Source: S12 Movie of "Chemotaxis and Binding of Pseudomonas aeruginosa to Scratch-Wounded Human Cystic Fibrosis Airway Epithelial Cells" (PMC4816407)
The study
The authors grow human cystic fibrosis airway epithelial cells (CFBE41o-) as confluent monolayers on coverglasses, add Pseudomonas aeruginosa to the bath, scratch the monolayer with a needle in the field of view, and film how the bacteria behave before and after. They compare normal strains with mutants lacking chemotaxis signalling, amino acid receptors, flagella or pili.

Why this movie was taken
It is the reference recording with strain PAK expressing GFP, which has its flagella and pili, for comparison with PAK mutants lacking either one. Bacteria (about 2 per epithelial cell) are in Ringer solution; the scratch is made about 5 min into the recording. Single greyscale panel: bright spots and rods are GFP bacteria. No epithelial dye is stated for this movie, and the monolayer and wound are not labelled in the two frames seen. Confocal, 20x objective, focused about 2–5 µm above the monolayer. Methods give one image every 20 s; 60 frames. No printed clock or scale bar.

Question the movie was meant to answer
Do the number, position and movement of the bacteria change after the monolayer is scratched, and if so where and for how long?

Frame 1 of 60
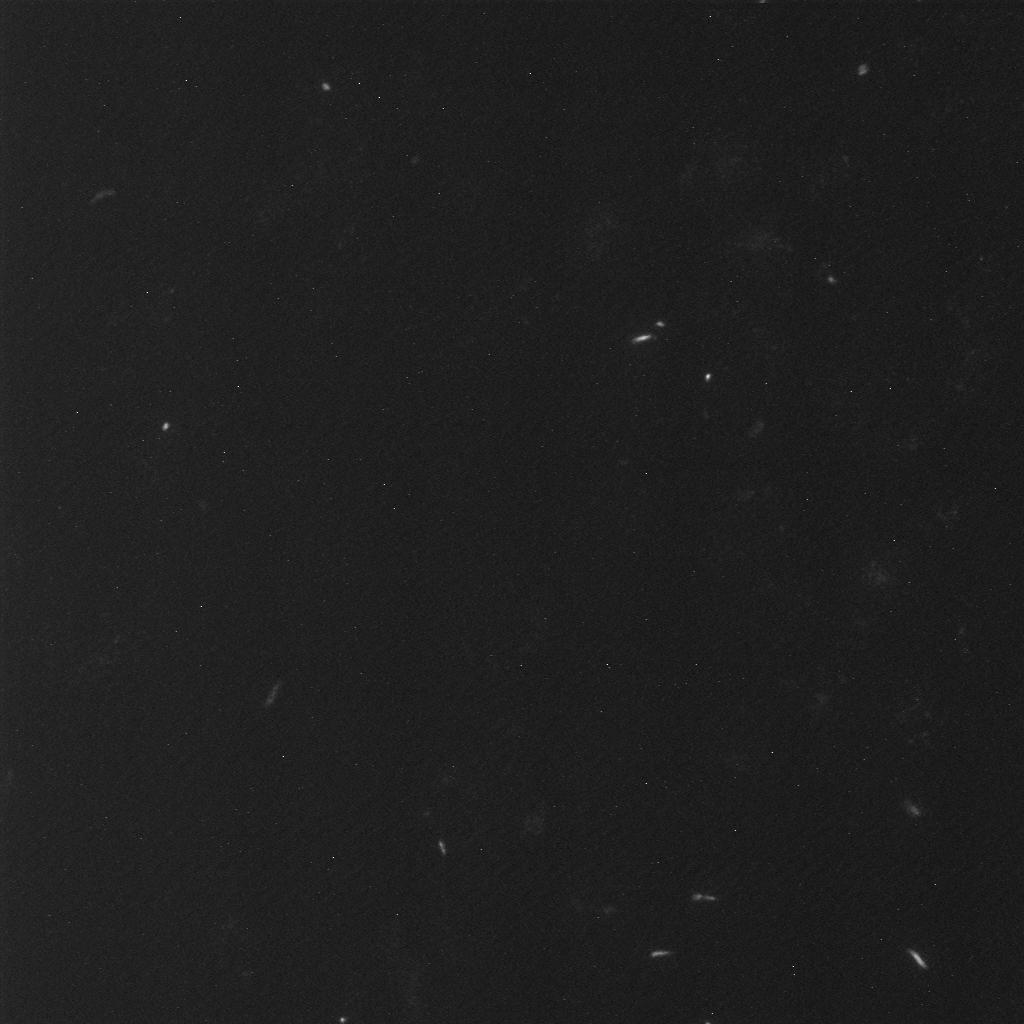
The bacteria are sparse and scattered over what should still be an intact airway epithelium, as the scratch is due only about 5 min into the recording. *Pseudomonas aeruginosa* PAK swims by rotating a single polar flagellum, and it pulls itself over surfaces by extending, attaching and retracting type IV pili. Its chemoreceptors bias swimming toward nutrients such as amino acids. The CFBE41o- cells beneath are unlabelled; joined by junctions, they normally keep most of their cytosolic contents from the bath. Tearing them should spill those contents and expose basal surfaces and matrix, so the wound could both attract bacteria and give them somewhere to attach.

Only about fifteen PAK cells are distinct, some as rods and others as compact spots, probably rods seen end-on. They point in various directions and form no cluster or line, so nothing yet marks a preferred site. With about two bacteria added per epithelial cell, most are probably swimming in the fluid outside this thin optical section just above the monolayer. The faint, blurred patches may be bacteria out of focus, or weak epithelial autofluorescence. One frame cannot separate swimmers from attached cells; the coming pre-scratch frames will give that baseline.

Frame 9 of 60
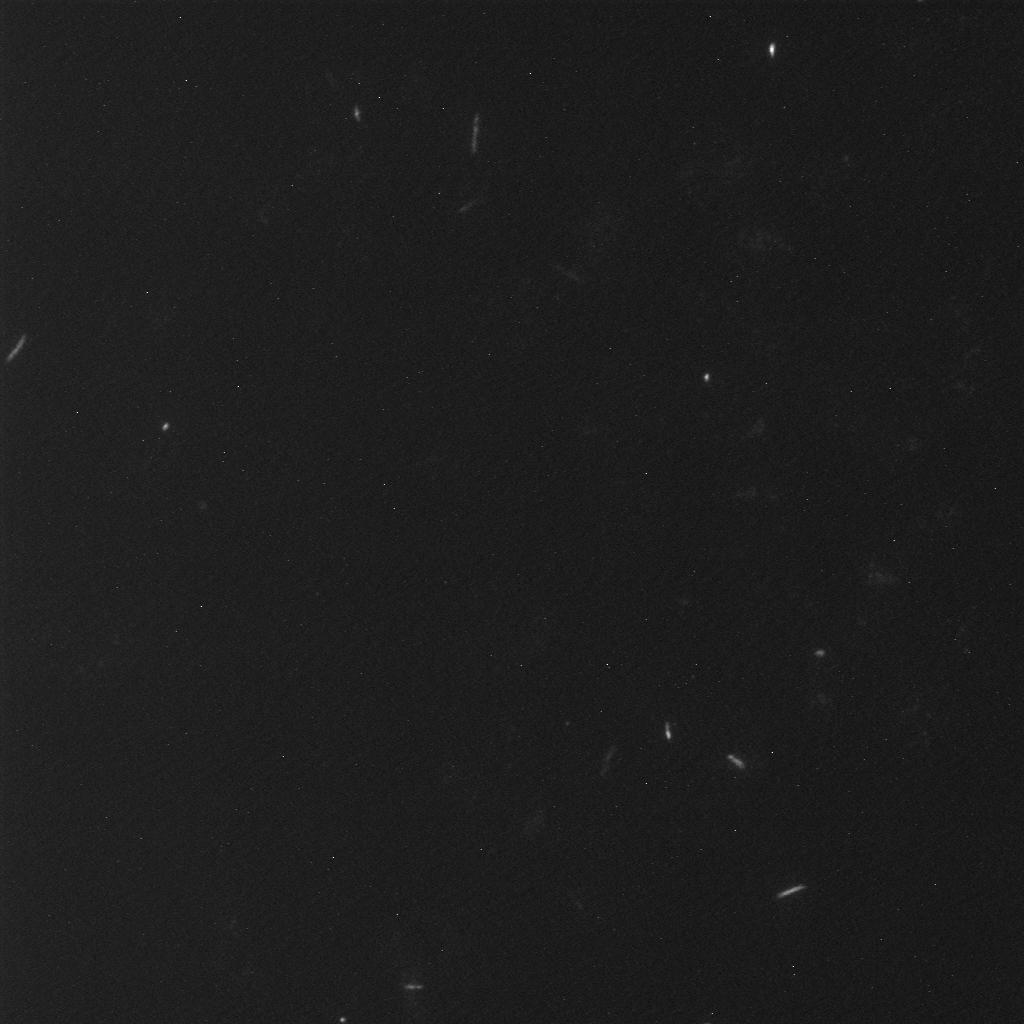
The PAK bacteria are in their pre-wound state: most swim freely past the epithelium, and very few stay on it. Over about 160 s nearly every bright cell is replaced from one image to the next, while the number in focus stays low, at roughly a dozen, with no favoured place or heading. *P. aeruginosa* swims at tens of µm per second in other work, so individuals cannot be linked across 20 s gaps; flagellar swimming probably drives this turnover.

Three compact spots keep their positions throughout and are probably attached bacteria, though pili or another adhesin could be holding them. Because these fixed cells are compact while the transient ones are often several times longer, I would correct the first note: many "rods" are probably swimmers smeared during exposure, and several faint patches stay put, so they are not swimmers. With no sign of local accumulation, the apical surface seems to offer little attraction or anchorage before the scratch.

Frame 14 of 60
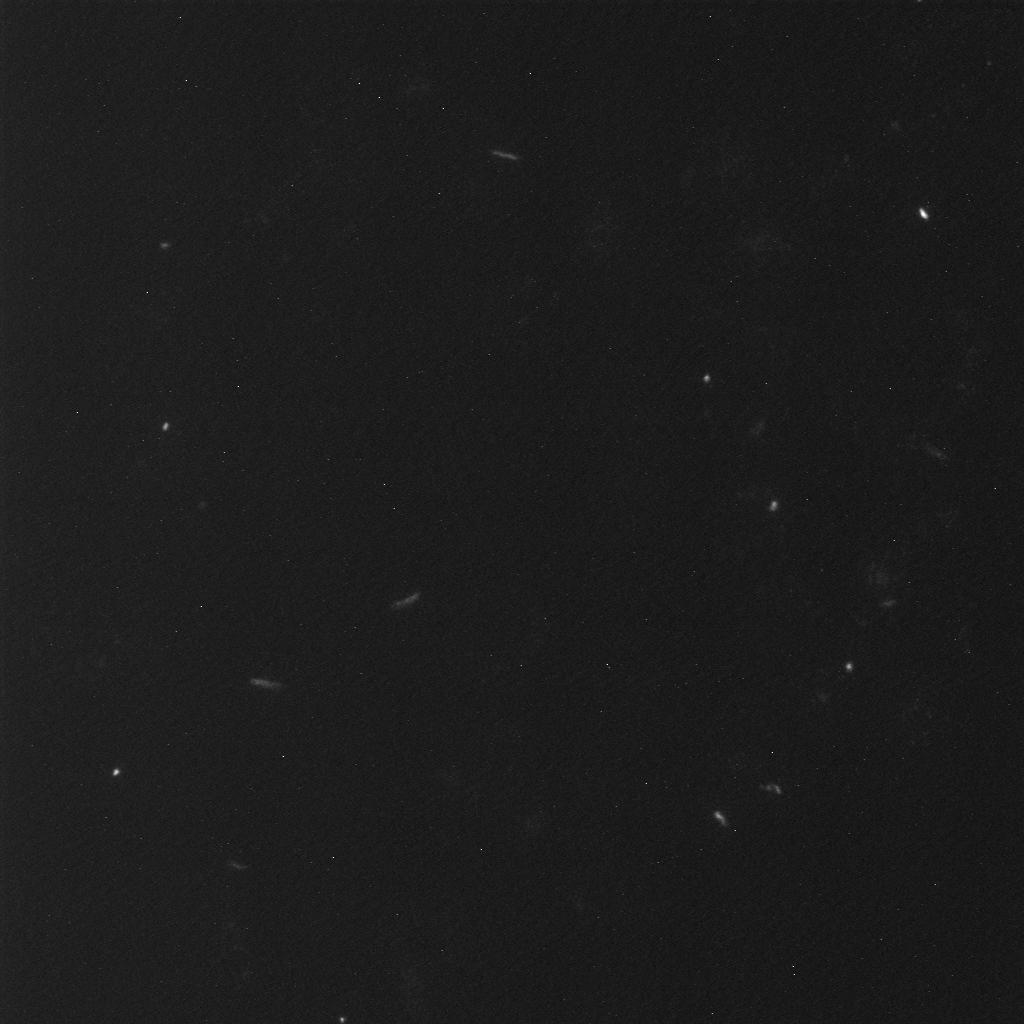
Nearly all PAK cells still swim in and out of the plane just above the epithelium, but a third behaviour now stands out. At least three bacteria can be followed between successive images, each creeping only a few body lengths per 20 s. This corrects my earlier claim that individuals cannot be linked, which holds only for the swimmers. The slow cells are far apart yet share roughly the same heading, while the three anchored cells stay put, so the view itself is not shifting.

The shared heading suggests non-swimming bacteria carried by slow bath flow; pili-driven twitching could be as slow, but would probably send cells in different directions. Slow movement alone is therefore no sign of surface crawling.

At about 260 s, before the expected scratch, the number in focus has dipped and recovered to about fifteen without lasting accumulation, and no wound response is visible.

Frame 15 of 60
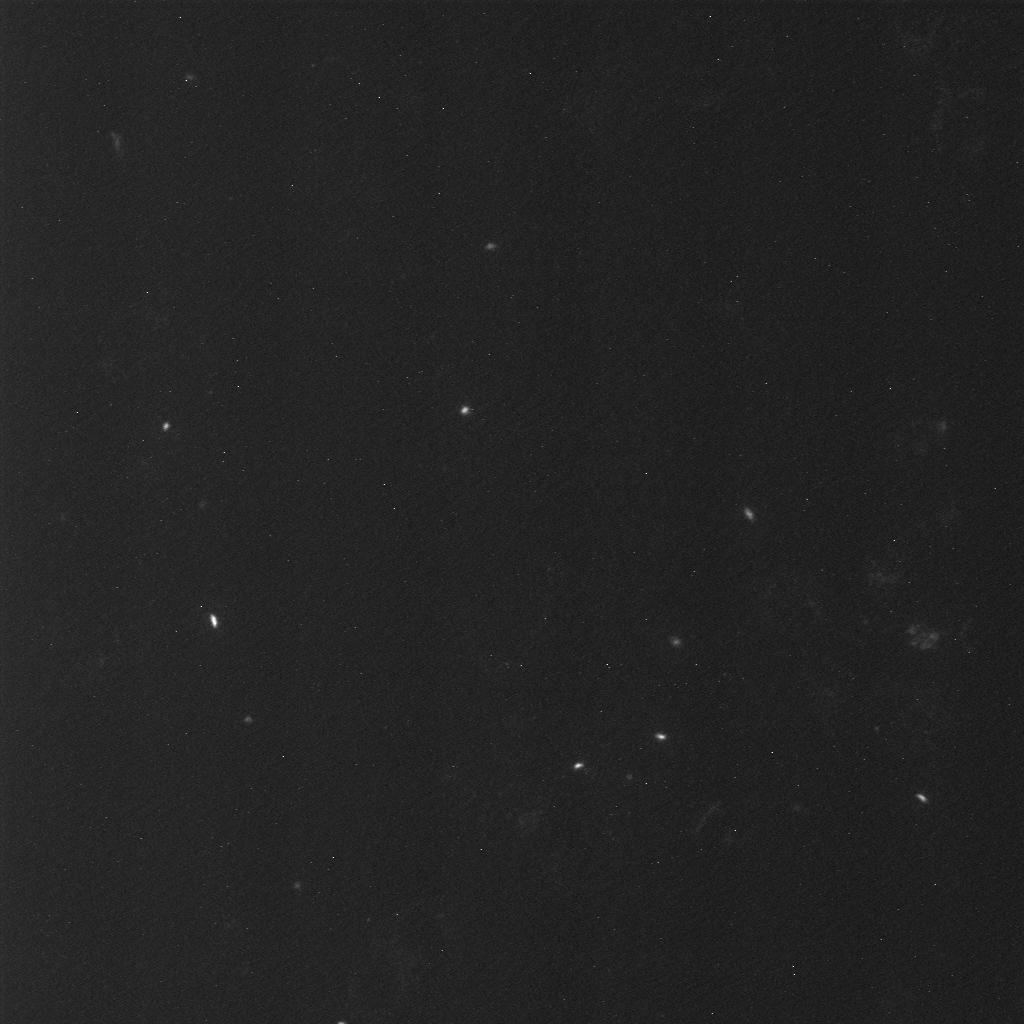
The epithelium has probably just been wounded, while the PAK cells have not yet responded. Over the part of the monolayer away from the sparse flank, the faint epithelial patches that had kept their places since the start are largely gone at about 280 s, and a mottled body appears beside a patch that remains. A bacterium that had been anchored in that same area vanishes. On the sparse flank both the epithelial pattern and its anchored cell are unchanged, so neither a view shift nor a general focus change explains this. The needle has probably swept cells, and the bacterium on them, from one region between 260 and 280 s; the mottled body could be a torn or displaced cell. No wound edge is visible, so this remains an inference.

The bacteria in focus still number about fifteen to twenty, with no gathering site, and most have been replaced within 20 s. At most one crept slowly, and the shared heading of the earlier drifters is gone, as expected if the bath was disturbed.

Most newcomers are compact, whereas several bacteria one image earlier were drawn out. Compactness therefore does not mark an attached cell; orientation and swimming speed or direction during exposure probably set the apparent length.

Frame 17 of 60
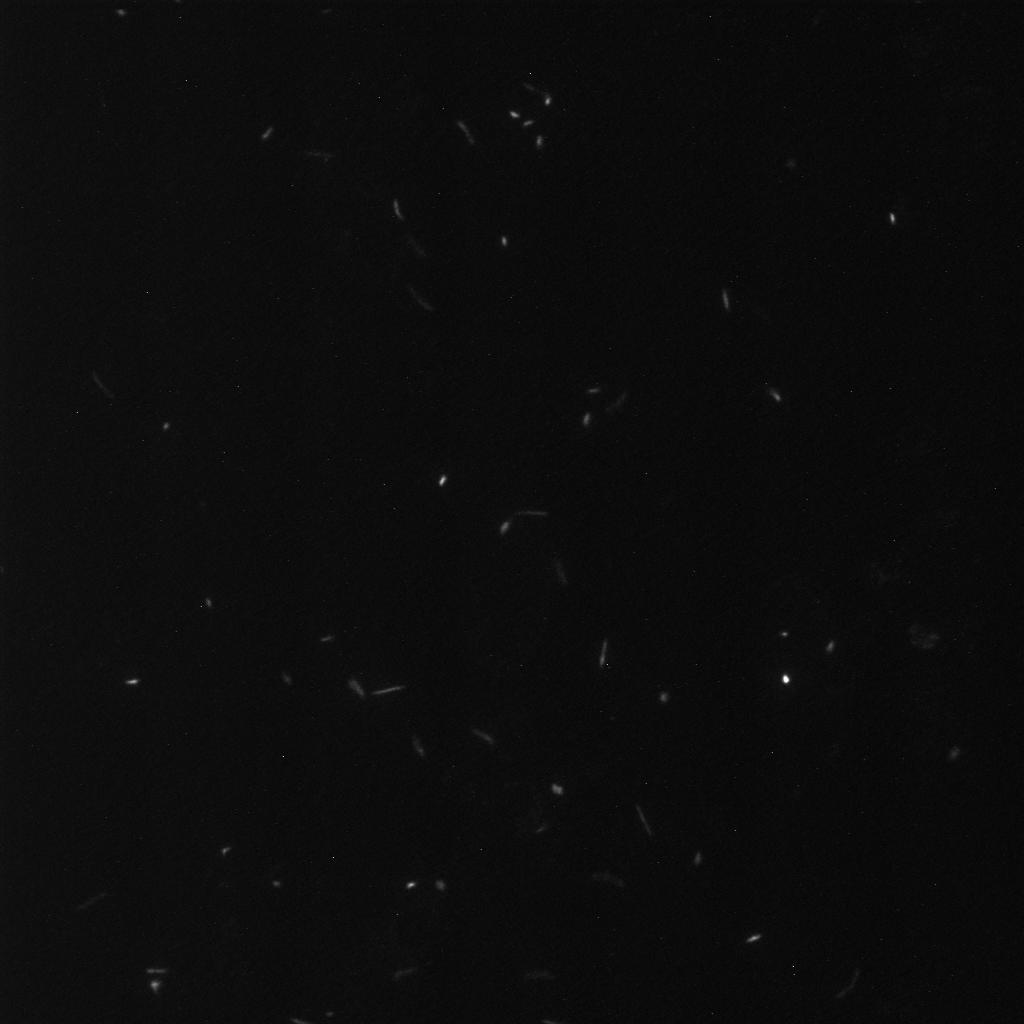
The PAK population changes abruptly: bacteria in the thin layer above the epithelium rise from about twenty at 300 s to about fifty at 320 s. This far exceeds earlier fluctuations. It comes 40–60 s after the epithelial pattern was disrupted, so the bacteria respond only after a short delay. That delay is what chemotaxis needs, as injured cells must leak and the attractant must spread before swimmers turn toward it. In a companion recording with strain PAO1, where the torn monolayer can be seen, bacteria likewise stay sparse just after the scratch and build up over the next images.

Many newcomers are drawn out and curved, as expected of flagellar swimmers during exposure, so the gain is mainly in swimming rather than attached cells. They are densest in a broad central zone, with one tight group of about five at the border of the disrupted region, and sparse on the flank where the epithelial pattern survived. The anchored cell and mottled body keep their places, arguing against a shifted view. The anchored cell dims together with the background, so recording sensitivity has fallen, and the rise is if anything understated.

Needle stirring could also bring bacteria down; continued gathering would favour chemotaxis.

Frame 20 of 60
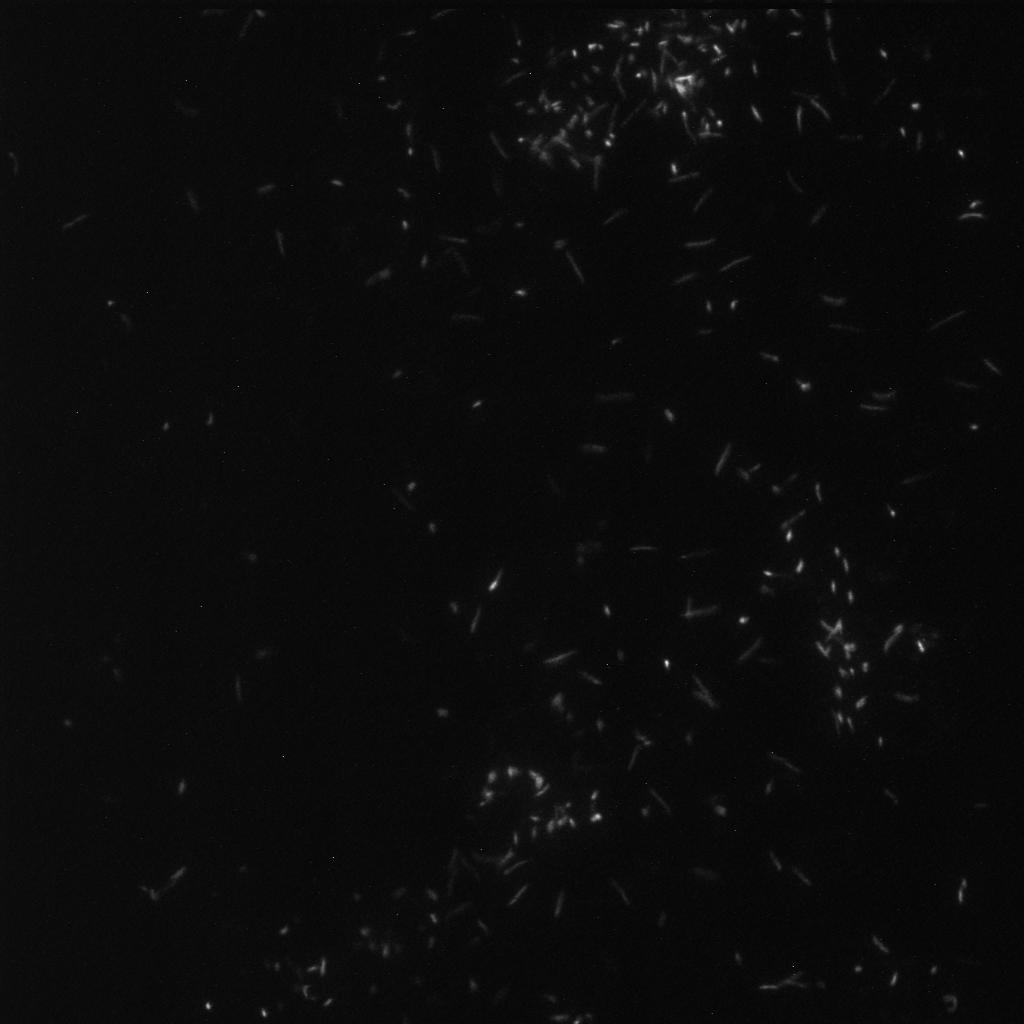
The PAK population is now gathering at particular places on the epithelium, as expected of chemotaxis toward injured cells. Over 60 s the bacteria in focus rise steadily from about fifty to around two hundred, and patches that began as a few cells keep filling. The largest is next to the first tight group of five. Another forms an arc of compact cells, and a file of closely spaced bacteria appears on a third site. The opposite flank stays sparse, and its anchored cell has not moved.

Stirring alone should fade and mix rather than sharpen, so it now explains little of the gain. Separate patches also correct my expectation of a single band: damaged cells or stretches of wound margin are probably leaking attractant, perhaps amino acids, and the arc and file may trace their edges.

Smeared swimmers still fill the spaces between patches, whereas the arc and file hold mostly compact cells. Those bacteria may be slowing or attaching, but persistence in fixed positions is not yet shown.

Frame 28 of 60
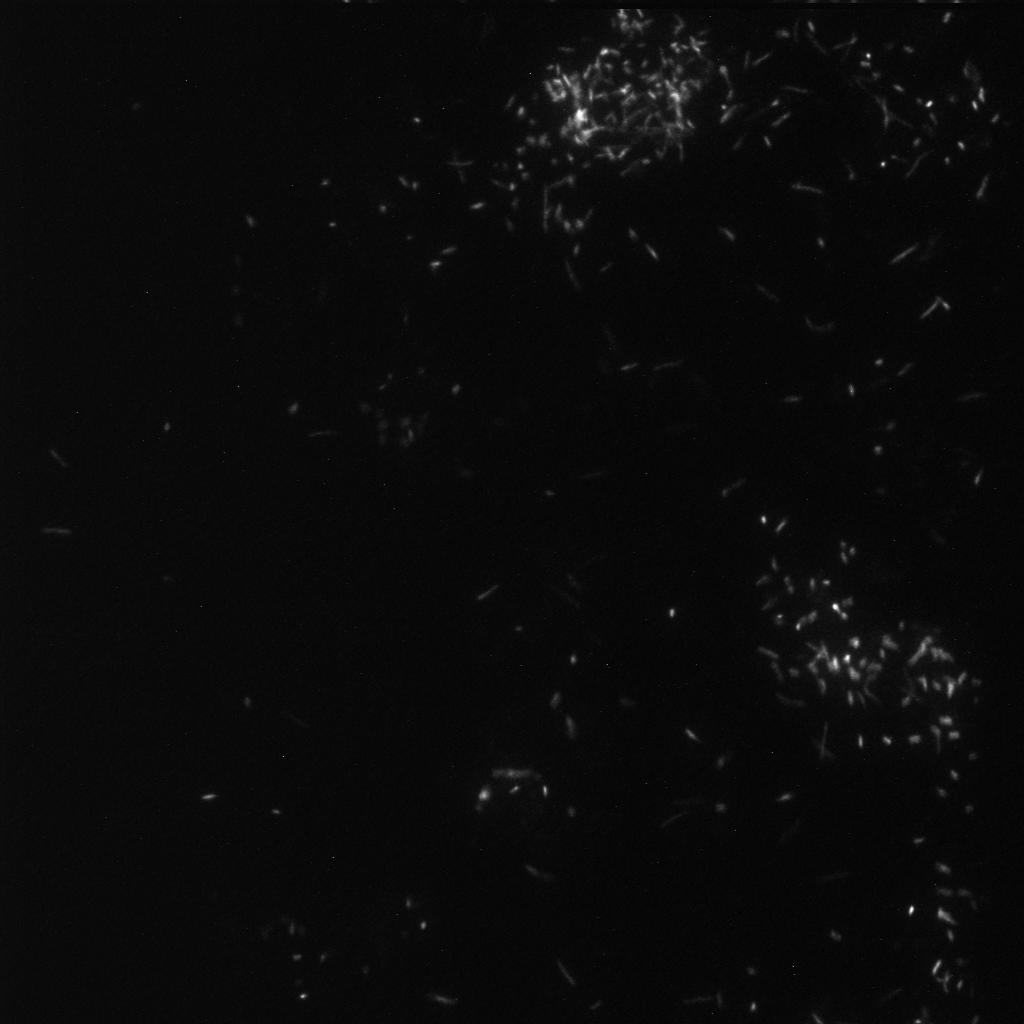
The PAK bacteria are now concentrating at a few lasting sites, while weaker ones empty. The largest swarm thickens until about 440–480 s, then stops growing and thins slightly. Its brightest knot stays at nearly the same spot from about 400 s, as if over a fixed source. The file broadens into a second patch spreading away from the big swarm, lines of compact cells form along the field margin on both sides of that patch, and a new faint cluster of about ten gathers near the anchored cell of the sparse flank. Meanwhile the arc dwindles from about twenty cells to half a dozen, the faint group beyond it falls from over twenty to about ten, and fewer swimmers remain between patches.

This fits chemotaxis toward injured cells that begin and stop leaking at different times: small sources probably run down or are diluted, and their bacteria swim off, although some could have left the focal plane. The arc's loss weakens my suggestion that most of its compact cells were attaching. Inside the big swarm many cells are still smeared and rearrange between images, so gathering mostly means swimmers repeatedly returning. Even so, about nine bodies there keep their positions in most images between 460 and 540 s, some at the knot, so attachment may be starting. The unmoved anchored cell rules out a view shift.

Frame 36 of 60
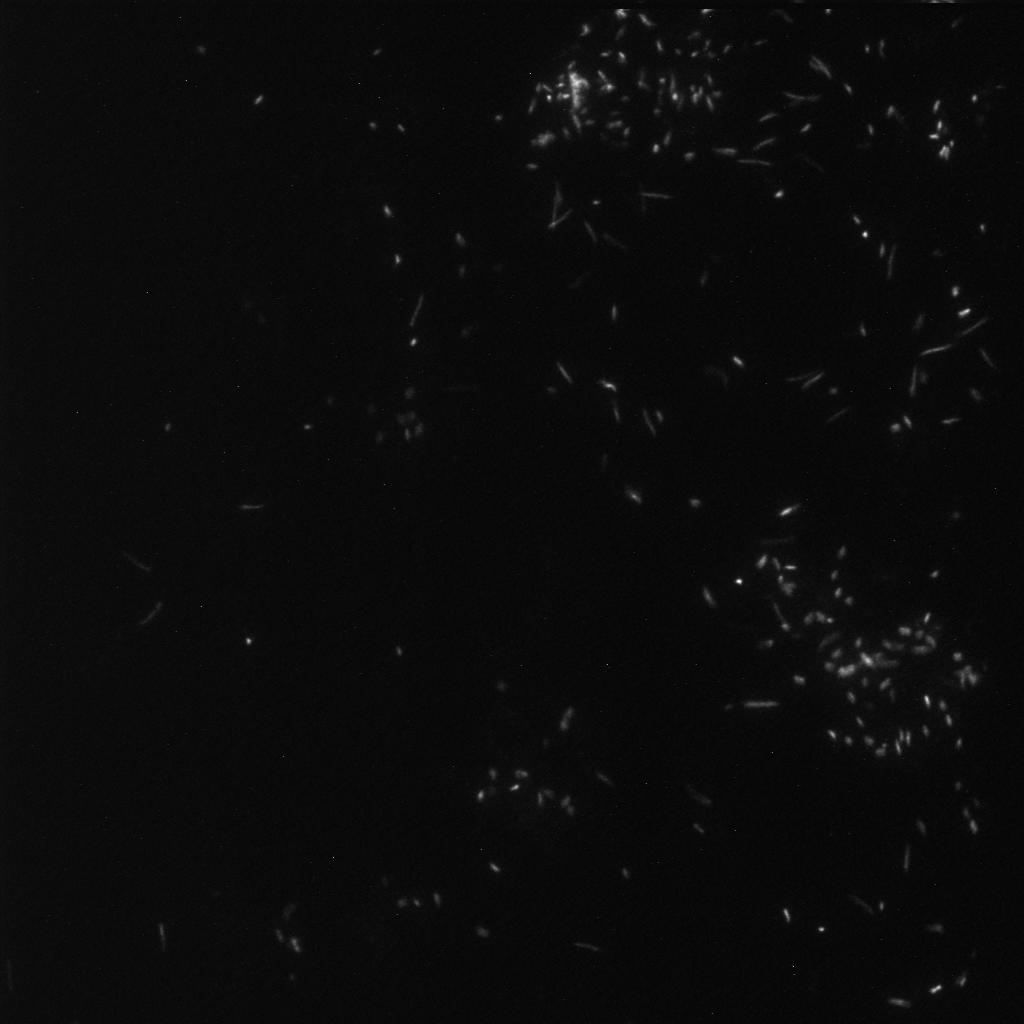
The largest PAK swarm is dispersing, while the second patch persists. Between about 540 and 700 s the large swarm loses roughly half its bacteria in focus, mostly away from its bright knot, leaving that knot beside a looser group. The second patch keeps a broadly similar number, but most of its cells rearrange and now spread into a loose outline, and the crowding along the field margin partly breaks up. The arc regains about ten cells, and the faint cluster near the sparse flank persists.

Probably the large source is leaking less and its attractant gradient is flattening as it diffuses, so swimmers turn back less often; some may also have moved out of the focal plane. Photobleaching or a general focus loss should have dimmed the second patch and the anchored cell too.

Not all the remaining cells are circulating. Between 580 and 660 s about thirty bodies keep their places in at least four of five images, most of them in the large swarm, the second patch and the arc; only about three would do so by chance. A minority has therefore probably attached within a few minutes of wounding, though immobile epithelial debris could contribute.

